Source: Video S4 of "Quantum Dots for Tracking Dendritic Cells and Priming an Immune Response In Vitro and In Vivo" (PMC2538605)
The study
The authors feed quantum dots (QDs, bright and photostable fluorescent nanocrystals) to mouse dendritic cells, image them in culture and in lymph nodes, and test QDs as carriers of antigen to T cells.

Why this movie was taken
It is part of the basic description of QD-containing vesicles in living cells. It shows a single dendritic cell, cultured from mouse bone marrow with GM-CSF and given medium containing 2 nM QDs. Red is QD fluorescence; the red spots are QD-containing vesicles. There is no separate marker for the cell outline, nucleus or cytoskeleton. Single panel, live two-photon microscopy. The label at lower left gives the temperature; it reads 37 C in the first and last frames. The paper also cites this movie for its temperature test (23 to 37 °C), so the label may change in between; watch it. No clock or scale bar is printed. Images for vesicle tracking were taken every 700 ms, but the interval for this file is not stated.

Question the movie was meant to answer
How, if at all, do QD-containing vesicles move inside a dendritic cell, and does their movement depend on temperature?

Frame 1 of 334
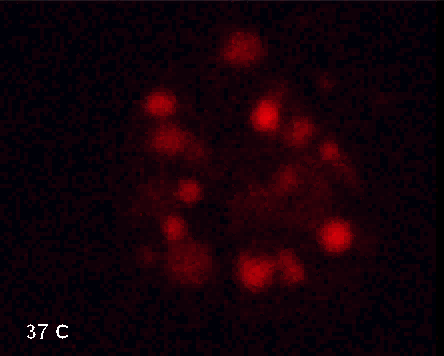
This dendritic cell has already taken up quantum dots from its medium and packed them into a dozen or so separate vesicles, with little signal spread between them, so most of the detectable cargo is membrane-enclosed rather than free in the cytosol. Immature dendritic cells grown in GM-CSF constantly sample fluid by macropinocytosis and endocytosis. In other cells, the resulting endosomes mature toward lysosomes while dynein and kinesin carry them along microtubules, in runs broken by pauses and reversals; in dendritic cells this route also feeds antigen processing for T cells.

The vesicles differ in brightness, probably because they hold different QD loads after repeated uptake and fusion, although the dimmer, blurrier ones may simply lie outside the focal plane. They form a loose ring around a region with only faint haze. The nucleus could be excluding them there, but without a nuclear or membrane marker that is a guess. Two vesicles at one edge of the ring nearly touch; whether they are fusing, tethered or merely overlapping cannot be told.

The cell is at 37 °C, where motor ATPases should be fully active. A single frame cannot show movement; the test is whether vesicles travel in directed runs or merely jiggle, and whether temperature changes that.

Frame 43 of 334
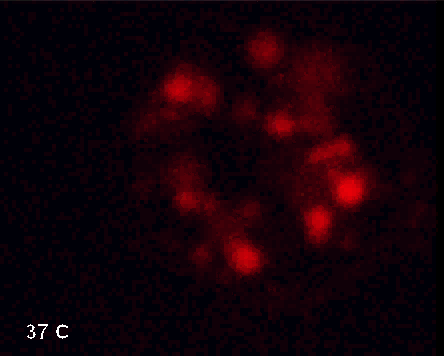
The dendritic cell is rearranging its QD vesicles individually at 37 °C. The bright vesicle on one flank travels nearly two of its own widths along the ring, fastest midway through the interval, then stays near its new position with only small outward shifts. The near-touching pair overlaps, resolves again and separates: one member stays low, while the other, if followed correctly, jumps more than its own width within two frames and stops against the bright vesicle. The vesicle at the far end of the cell barely moves. Such different paths rule out stage drift or whole-cell movement as the sole cause. Large steps followed by near-pauses suggest microtubule motors, though cytoplasmic flow could contribute.

The pair was therefore overlapping or briefly tethered rather than fusing. An elongated structure persists on the flank, either an endosomal tubule or two vesicles in contact. The central gap becomes darker and clearer, still consistent with a nucleus, although a small vesicle appears near its margin, perhaps passing above or below. With temperature unchanged, this is the 37 °C baseline.

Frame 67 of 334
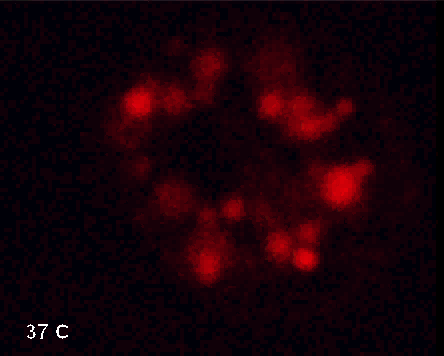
The dendritic cell is moving its QD vesicles both together and individually, still at 37 °C. The vesicles at the far end and the neighbouring flank, along with a blurred neighbour, shift the same way around the dark centre. This shared drift suggests that reshaping of the cell or cytoplasmic flow carries part of the movement. It cannot explain everything: on the opposite flank the brightest vesicle stays nearly in place, while two vesicles converge from opposite directions. If followed correctly, one of these makes a large early step, then hovers, as expected of a motor-driven run and pause.

Contacts also change. Signal beside the brightest vesicle joins its edge, after which that vesicle looks larger with a small neighbour on its outer side. Fusion is possible, but so is passing overlap or a focus change. One of the converging vesicles gains a dimmer companion that separates partly and stays close, which could be fission, tethering or separation of overlapping vesicles. Without a temperature change, none of this tests temperature dependence.

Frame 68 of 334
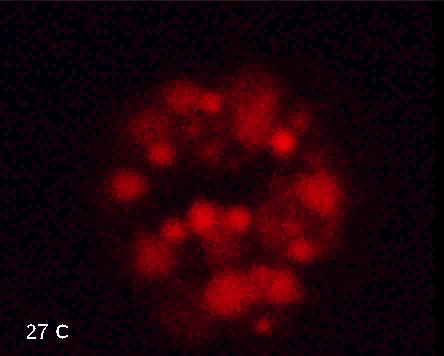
The cell is now at 27 °C, but the rearrangement at this switch should not be read as a response to cooling. Nearly every vesicle changes position, size or brightness between two consecutive frames, while at 37 °C most shifted only gradually, so the recording was probably interrupted while the cell cooled and was refocused. Individual vesicles cannot be matched across the break, and even whether this is the same cell in the same plane is uncertain.

The QD cargo is still held in discrete vesicles around a dark, now narrower centre, with more haze between them. Longer transport, a different focal plane or further uptake could each explain that.

The test starts from here. In purified kinesin and in axons of other animals, a 10 °C drop slows transport by roughly half [PMC7959718], whereas passive diffusion falls by only about a fifth as the fluid thickens. Markedly slower, shorter runs would therefore favour ATP-driven movement, though actin-driven flow would slow too.

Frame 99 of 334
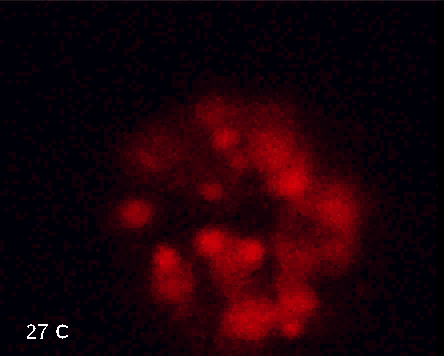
The cooled dendritic cell still transports QD vesicles: 27 °C has not stopped long-range movement. Nearly all vesicles, including the lone one at the cell's edge, shift the same way by roughly similar amounts, so this shared part probably reflects cell movement or stage drift and should not count as transport.

Against that drift, one small vesicle leaves the ring early, crosses several of its own widths into the dark central gap, then hovers there and dims late. If followed correctly, this run and pause resembles motor transport on microtubules, and passive jiggling is less likely. Its path could pass above or below a nucleus, so the gap's identity remains open.

Another small vesicle leaves the bright inner pair and stays against a larger, dimmer body, suggesting docking, though overlap is possible. The pair keeps its spacing over a shared dim body, perhaps one tethered complex. One run cannot show whether cooling slowed transport, especially with the frame interval unknown.

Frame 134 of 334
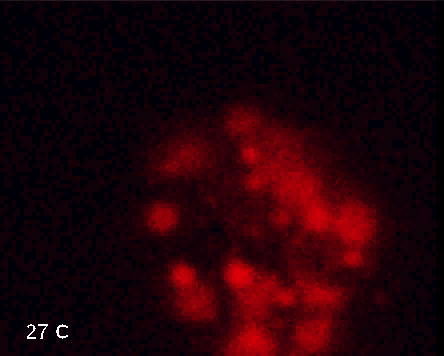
At 27 °C the dendritic cell sends a small QD vesicle out and brings it back. The vesicle emerges below the dim body on the lone edge vesicle's flank, closes on that vesicle over several frames until a narrow gap remains, then reverses and returns to the dim body, where it is lost in that signal. Such a round trip fits an endosome switching between opposing motors; vesicles carrying both dynein and kinesin run, pause and reverse in this way without other regulators [PMC10662051]. It neither fused nor stayed docked with the edge vesicle.

Contacts are also changing. At the top of the cell, one vesicle elongates and then resolves into two that move apart and later realign, consistent with fission or with overlapping vesicles separating. The bright inner pair tilts and narrows, then widens late as one member dims, so my suggestion of a fixed tethered complex now looks doubtful. The vesicle in the central gap mostly hovers and fades, probably leaving focus.

Once shared drift is removed, vesicles across this 27 °C stretch move about half as far per frame as in the first 37 °C stretch. Cooling has therefore probably slowed transport without stopping it, provided frames are equally spaced.

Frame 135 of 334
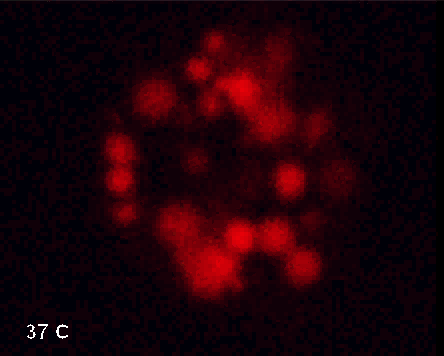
The dendritic cell is back at 37 °C, so the movie can now test whether any effect of cooling is reversible. The jump itself is not a warming response: between two consecutive frames nearly the whole vesicle pattern is replaced, so recording was probably interrupted again. Individual vesicles cannot be matched, and even the cell's identity is uncertain.

The QD cargo is still in discrete vesicles around a wide dark centre, with much less haze between them than at 27 °C. If this is the same cell, that favours focal plane over QD leakage or further uptake as the source of the haze, since leaked dots should not clear. A faint vesicle lies within the gap, so a nucleus there remains unproven. Three vesicles line up along one edge, perhaps sharing a track or the cell cortex.

In other mammalian cells, most microtubules survive 27 °C, so motors should regain speed promptly on rewarming. Faster, longer runs here would support temperature-dependent transport; continued sluggishness would suggest damage or cell-to-cell variation.

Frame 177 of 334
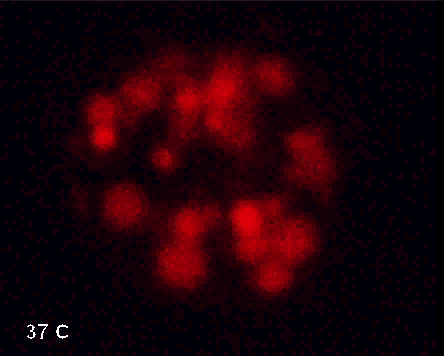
Back at 37 °C, the dendritic cell reorganises its vesicles over longer distances, in bursts and on separate paths. One large, dim vesicle leaves the lower cluster and travels nearly two of its own widths outward, to the flank below the edge pair, mostly after the first third of the interval. Meanwhile the bright vesicle on the other flank holds near its place, then moves inward and joins the lower group. These moves, and the climb of the edge pair, share a rotational sense, so circulating cytoplasm or a turning cell may contribute. The upper and lowest vesicles do not follow that circuit, which leaves room for microtubule motors.

The edge vesicles, now apparently two, overlap, swing side by side, separate and close again without lasting fusion, as if tethered or sharing a track. Two vesicles low on the other flank likewise merge into one bright body and later look double again. The gap vesicle mostly hovers and sharpens late, probably by entering focus.

Such large displacements fit recovery of active transport on rewarming, though the cell is not proven to be the same one.

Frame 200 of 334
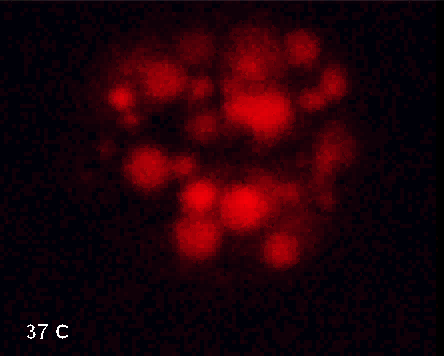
At 37 °C the dendritic cell keeps transporting QD vesicles while their contacts form and break. Most of the pattern drifts the same way, so that part is probably movement of the cell or stage. Beyond it, a vesicle on the flank opposite the edge pair separates early from a dim body and moves toward the top of the cell. Another from the upper cluster later moves inward to a large, brightening vesicle until the two are no longer distinct. Docking, fusion or overlap could each explain this.

A thin strand briefly links the large flank vesicle to a dim body in the gap, then gives way to a small vesicle beside it. This could be an endosomal tubule retracting or breaking, or vesicles aligned on one track.

The large vesicle brightened within the gap's upper part, probably coming into focus, and the strand crosses the gap too. My suggestion of a nucleus there is now weaker, though both could lie above or below it.

With shared drift removed, vesicles since rewarming move about twice as far per frame as at 27 °C, matching the first 37 °C stretch. The slowing was therefore reversible, if frames are equally spaced.

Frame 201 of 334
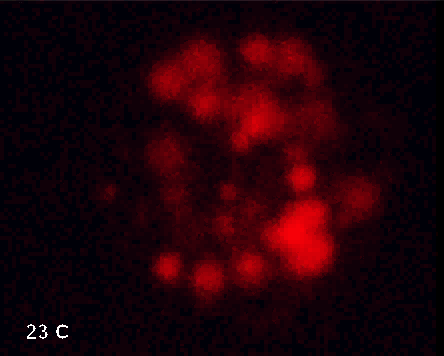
The dendritic cell is now at 23 °C, the strongest cooling so far, but its new vesicle arrangement is not a response to the cold. Almost the whole pattern is replaced between consecutive frames, as at the earlier switches, so this is probably another break in recording; vesicles cannot be matched across it, and the cell may be a different one.

The QD cargo remains in discrete vesicles around a dim centre. On one flank, several bright lobes merge into a large mass, either crowded or fusing vesicles. Because it is already there at the start of this segment, cooling cannot be credited with making it. Faint small vesicles lie within the gap, again leaving a nucleus unproven.

In other mammalian cells, fusion of late endosomes with lysosomes is largely blocked only below about 20 °C, and most microtubules survive 23 °C. Motors should therefore slow rather than stop. Shorter, rarer runs than at 37 °C would support ATP-driven transport; diffusion should fall by only about a third.

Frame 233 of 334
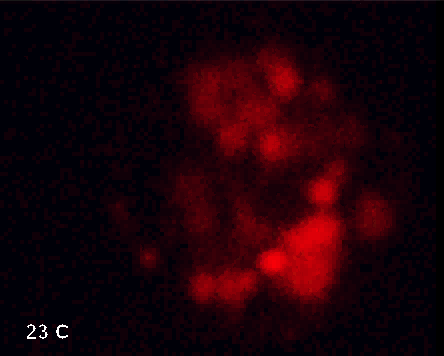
At 23 °C the dendritic cell still moves individual QD vesicles, so even this cooling has not stopped transport. Most of the pattern drifts together, which probably reflects cell or stage movement. Against that drift, a bright spot inside the large flank mass moves along its inner side over several samples and ends as a distinct vesicle. The mass is therefore at least partly a crowd of separate endosomes rather than one fused body. This steady displacement favours motor pulling over random jiggling, though cytoplasmic flow is possible.

Nearby, the row of three vesicles closes up: the innermost becomes indistinguishable from the mass midway, while the other two come to touch. Docking, fusion or overlap could explain this. A small vesicle appears late at the outer edge and shifts outward, perhaps after entering focus. The gap's faint vesicles converge into one spot, then blur and fade, and the upper cluster dims late, suggesting a focus change.

With shared drift removed, vesicles here move under half as far per frame as at 37 °C, and slightly less far than at 27 °C. That graded fall is what slowed motors would predict and more than thickening of the fluid alone should cause, provided frames are equally spaced.

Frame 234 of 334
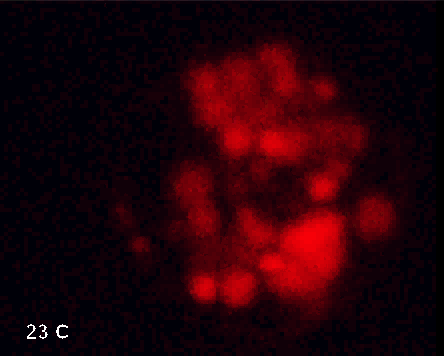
The dendritic cell keeps almost the same vesicle layout at 23 °C, while its QD signal brightens nearly everywhere between consecutive frames. New uptake would not fill so many separate vesicles at once, so the cell was probably refocused, perhaps after a short pause. This supports focus loss, rather than loss of QDs, as the cause of the earlier dimming in the upper cluster and gap.

Sharper focus also clarifies contacts. The two touching vesicles in the lower row are again distinct, so they had not fused, and a dark line now separates the vesicle above the large mass. The spot on the mass's inner side is less distinct, through renewed contact or overlap. The centre stays dark as its surroundings brighten, which mildly favours an excluded region such as a nucleus.

The lone small vesicle at the outer edge shifts by about its own width while most neighbours stay nearly still. With a possible pause, that cannot be read as a speed. Temperature switches replaced the layout far more, suggesting longer breaks or different cells there.

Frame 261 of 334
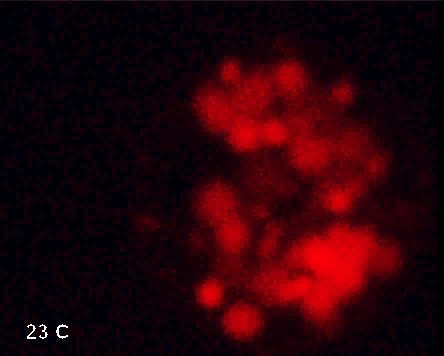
At 23 °C the dendritic cell still brings QD vesicles together and pulls them apart, without lasting fusion in the contacts that can be followed. Most of the pattern drifts together, so only departures from that drift count. The bright body in the inner row resolves early into a small bright vesicle and a dimmer one. The small vesicle closes on its neighbour until the two look like one rod, then they separate. The two lower vesicles likewise touch, then part as one moves outward. Such reversible contacts suggest tethering or brief docking, with motors probably supplying some of the pull, though overlap in depth is possible.

The gap between the dim outer vesicle and the large mass closes, mostly because the mass shifts and spreads toward it, so this need not be transport of that vesicle. The inner-side spot stays distinct until late, then stretches into the mass; fusion or overlap could explain this. The mass also becomes more lobed, supporting a crowd of endosomes.

These moves span roughly a vesicle width or two and develop over many frames, in keeping with the reduced mobility already seen at 23 °C.

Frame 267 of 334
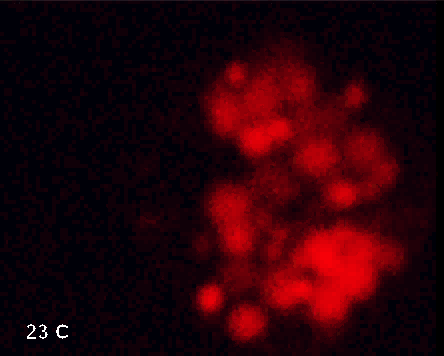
At 23 °C the dendritic cell makes only small adjustments in this short interval, most of them shared. The upper cluster and flank vesicles shift sideways together, while the two lowest vesicles lag. This uneven drift suggests slight cell rotation, reshaping or internal flow rather than stage drift alone.

Against it, the small bright vesicle in the inner row and its larger neighbour come back into contact over the first few samples, then remain touching. Repeated meeting and parting of the same two suggests a tether or shared track, with no sign yet of lasting fusion. The bright vesicle above the large mass also edges away from it, by less than its own width, too little to tell motor pulling from passive motion.

The inner-side body is again partly distinct from the mass, which weakens my suggestion that it had fused. No long run appears. Across this second 23 °C stretch as a whole, drift-free movement per frame is about two-fifths of that at 37 °C, as low as in the first, so the cold cell's vesicles stay slowed throughout.

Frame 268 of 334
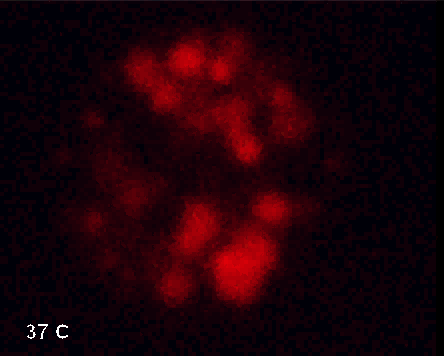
The dendritic cell is back at 37 °C for a second reversibility test, but its new vesicle layout is not a warming response. As at the earlier temperature switches, nearly the whole pattern is replaced between consecutive frames, so recording was probably interrupted.

A large bright body low in the ring, with a rounder vesicle above it, loosely recalls the 23 °C layout and hints at the same cell. If so, the lobed mass is now smaller and more compact. Its endosomes could have dispersed or fused during the break, or a different plane may simply cut through less of it.

The vesicles are dimmer overall, which need not mean lost cargo: focus may differ, and QDs themselves emit somewhat less when warm. That could also have contributed to the reduced haze at the first rewarming, which I put down mainly to focus.

The QD cargo remains in discrete vesicles around a darker centre. Longer, more frequent runs from here would support motors recovering their speed.

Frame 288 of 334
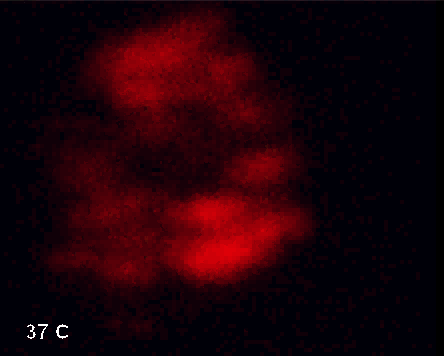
At 37 °C the dendritic cell moves some QD vesicles independently. Early on, the flank vesicle pulls away from the large low body, reverses briefly, then stays outside it. In the first half of the interval, the vesicle bordering the gap shifts toward the low group by about its own width, after barely moving, if followed correctly. Such a stationary phase then a shift suggests a motor-driven run, though local flow is possible.

The inner vesicle closes on the large body more gradually. Late in the interval, a curved bridge around a dark spot links them: a tubule, partial fusion or a row of crowded endosomes could produce it.

The cell's QD signal fades gradually, then rebounds in one step across nearly all vesicles, so focus, rather than cargo loss or new uptake, is the likely cause. The larger, lobed mass then revealed favours my earlier plane explanation for its compactness. In the last frame, similarly stretched vesicles imply cell or stage motion during the scan, not widespread fusion or QD leakage.

With shared drift removed, vesicles move more than twice as far per frame as at 23 °C. A second rewarming has thus restored 37 °C mobility, assuming equal frame spacing.

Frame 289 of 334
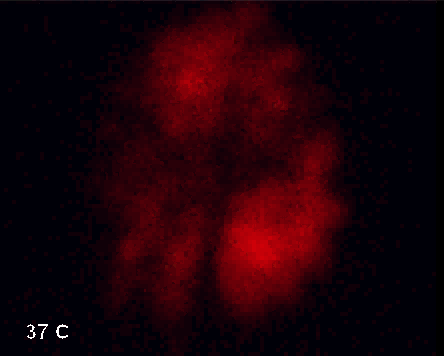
The dendritic cell's whole vesicle pattern jumps sideways together in a single step at 37 °C, so this is probably stage or whole-cell displacement, perhaps across a short pause, rather than transport of individual vesicles. The upper cluster, the flank vesicle and the large low mass all move the same way by broadly similar amounts, keeping their rough order around a dimmer centre.

The vesicles' stretch also changes together, from mostly crosswise to more lengthwise, while bright bodies dim and spread. Endosomes would not all reshape in concert, so a focus change or motion during the scan is more likely. This supports my earlier reading of the stretched vesicles.

The inner vesicle and low mass now look like one broad body, and signal reaches the flank vesicle, but blur alone could join them, so neither fusion nor docking can be claimed. This step adds no evidence about motor speed or recovery on warming.

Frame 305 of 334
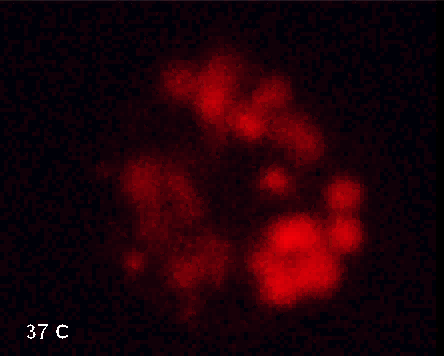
At 37 °C the dendritic cell sends a small QD vesicle into its central gap in a directed way. The vesicle appears late in the interval at the inner tip of an upper-flank body, separates from it, and advances toward the low mass, opening a gap of more than its own width while that body and the mass drift outward. This steady departure against the drift favours a motor pulling it along a microtubule. Its start could be fission or the parting of two overlapping vesicles.

Early refocusing separates the low mass from the flank vesicles, so their apparent joining in the previous note was blur. Those two flank vesicles then close on each other and stay in contact but distinct, suggesting docking or tethering without full fusion. The mass shifts between three lobes and a ring around a dark spot, probably endosomes crowded together and rearranging, though focus may contribute.

Similar runs occurred when cooled, so this one shows directed transport and does not by itself measure its speed; the recovery on rewarming rests on the vesicles as a group.

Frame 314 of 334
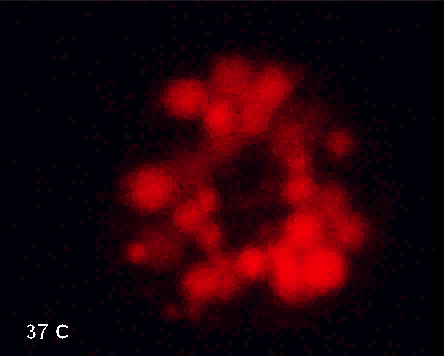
At 37 °C the dendritic cell extends one QD compartment toward another, then the link resolves into separate bodies. The small vesicle stops advancing and hovers at the gap's edge, so the run I described ended before it reached the mass. Instead, the mass's upper lobe narrows at its base and stretches up until it meets the vesicle midway. The column then breaks into the vesicle, a second small body and a lobe lower down. Motors pulling a tubule that then divides would fit, but so would stacked endosomes sliding apart.

The two flank vesicles turn inward, dim and blur together beside this column, through contact or focus loss. Late on, a bump on the mass's inner side becomes a distinct vesicle next to the lower body, another possible fission or parting.

Late brightening across much of the cell, with vesicles sharpening on the opposite flank, probably reflects focus. The gap stays dark despite it, mildly favouring an excluded region such as a nucleus.

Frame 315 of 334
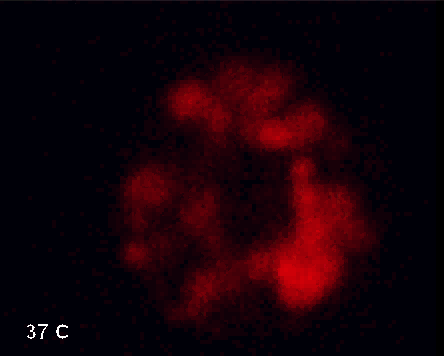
The dendritic cell keeps the same overall vesicle layout at 37 °C, while its QD signal dims nearly everywhere between consecutive frames. Quantum dots would not leave so many separate vesicles at once, so a focus change is the likely cause, perhaps across a short pause. The vesicles at the cell's edge stay close to where they were, so this is probably the same cell in a slightly different plane.

Against the dimming, one elongated bright body appears at the gap-facing side of the upper cluster, and the small outer vesicle nearby is no longer distinct. The body may have come into focus or moved during a pause; a single step cannot show a motor-driven run.

The column above the low mass is continuous again, which weakens my suggestion that a tubule had divided there. Blur, renewed contact or an intact tubule could each explain it. The gap stays dark in this plane too, compatible with a nucleus but not proof. Nothing here tests temperature dependence.

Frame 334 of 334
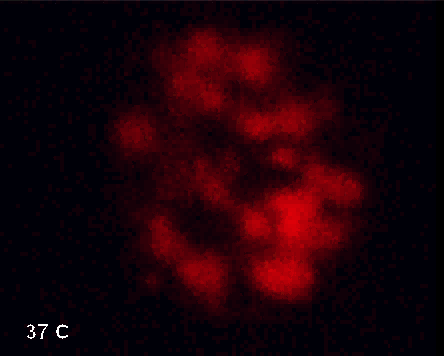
At 37 °C the dendritic cell spreads its crowded QD compartments into separate bodies. Early on, the tip of the column atop the low mass appears as a separate small vesicle close to the upper cluster and joins a body there, leaving a clear gap below. The shortened column then yields a second, round vesicle that hovers at the gap's edge before it too moves toward the upper cluster. The continuous column I noted last was therefore at least partly contact or blur, favouring stacked endosomes, or a tubule shedding vesicles, over one lasting tubule. Another vesicle on the mass's gap-facing side becomes distinct and shifts inward as the mass curves around a notch, then narrows into an upper and a lower body.

The larger edge vesicle later travels more than its own width toward the top, but much of the pattern drifts the same way, so most of that need not be transport; the smaller one below shifts inward. Dim bodies now divide the gap, weakening the nucleus reading.

Drift-free movement per frame matches the earlier 37 °C stretches and is more than twice that at 23 °C. Cooling thus reversibly slowed vesicle movement, provided frames were equally spaced.

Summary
The dendritic cell keeps its QD cargo in discrete vesicles, most likely endosomes and lysosomes, loosely ringed around a darker centre. In other cells, kinesin and dynein carry such vesicles along microtubules.

At 37 °C (frames 1–67), vesicles shifted on separate paths, with steps and pauses. At 27 °C (68–134), one entered the central gap and another ran to the edge vesicle and back. Back at 37 °C (135–200), vesicles moved farther across the cell, partly in a shared rotation. At 23 °C (201–267), movement continued in mostly modest steps, with contacts forming and breaking beside a large lobed mass. At 37 °C again (268–334), a small vesicle left an upper body and advanced into the gap (by 305), and the crowded mass partly resolved into separate bodies.

Each temperature switch replaced nearly the whole layout, so recording was probably interrupted and the cell may differ.

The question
QD vesicles move actively. Some hover or drift with their neighbours, while others make directed moves against that drift (68–99, 289–305), and one reversed (117–130), as cargo carried by opposing motors does [PMC10662051].

Movement depends on temperature, reversibly. With shared drift removed, vesicles moved about half as far per frame at 27 °C as at 37 °C, and about two-fifths as far at 23 °C. Their mean squared displacement grew at about half and a little over a quarter of the 37 °C rate. All three 37 °C stretches gave nearly the same values. Thickening of the fluid should cut passive diffusion by only a fifth to a third, while kinesin slows by roughly half per 10 °C [PMC7959718], so the fall favours energy-driven transport. Two cautions remain: the frame interval is not stated and must be assumed constant, and the cell may differ between stretches.

This movie does not show which filament is used. In a companion movie of the paper, nocodazole cut individual vesicle movement in the main cell to about half and then nearer a third, although a dim neighbour showed no clear drop; in another, cytochalasin D cut it by only about a tenth. That points to microtubules more than actin, with few cells sampled.

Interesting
1. Vesicles repeatedly meet and part without lasting fusion (135–177, 234–267). Late endosomes and lysosomes elsewhere exchange cargo in brief "kissing" contacts [PMC5026700], which here might spread antigen between compartments. I am moderately sure of the reversible contacts, not of exchange. Loading endosomes with two QD colours in successive pulses and imaging in fast 3D would test it.

2. QD signal sometimes forms strands or columns that later resolve into separate bodies (177–200, 305–334). In mouse dendritic cells, early endosomes form tubules whose detachment needs kinesin-1 and microtubules [PMC7156633], but stacked vesicles fit the last column at least as well. Confidence in tubules is low; a membrane marker with super-resolution or electron microscopy would decide.

3. Vesicles are mostly separate at frame 1 but crowd into a lobed mass by 201, which only partly resolves at the end. They could be gathering near the microtubule-organising centre as they mature, though a different cell or plane is possible. Confidence is low. Labelling the centrosome, nucleus and LAMP1 in one cell over time, with and without dynein inhibition, would test this.

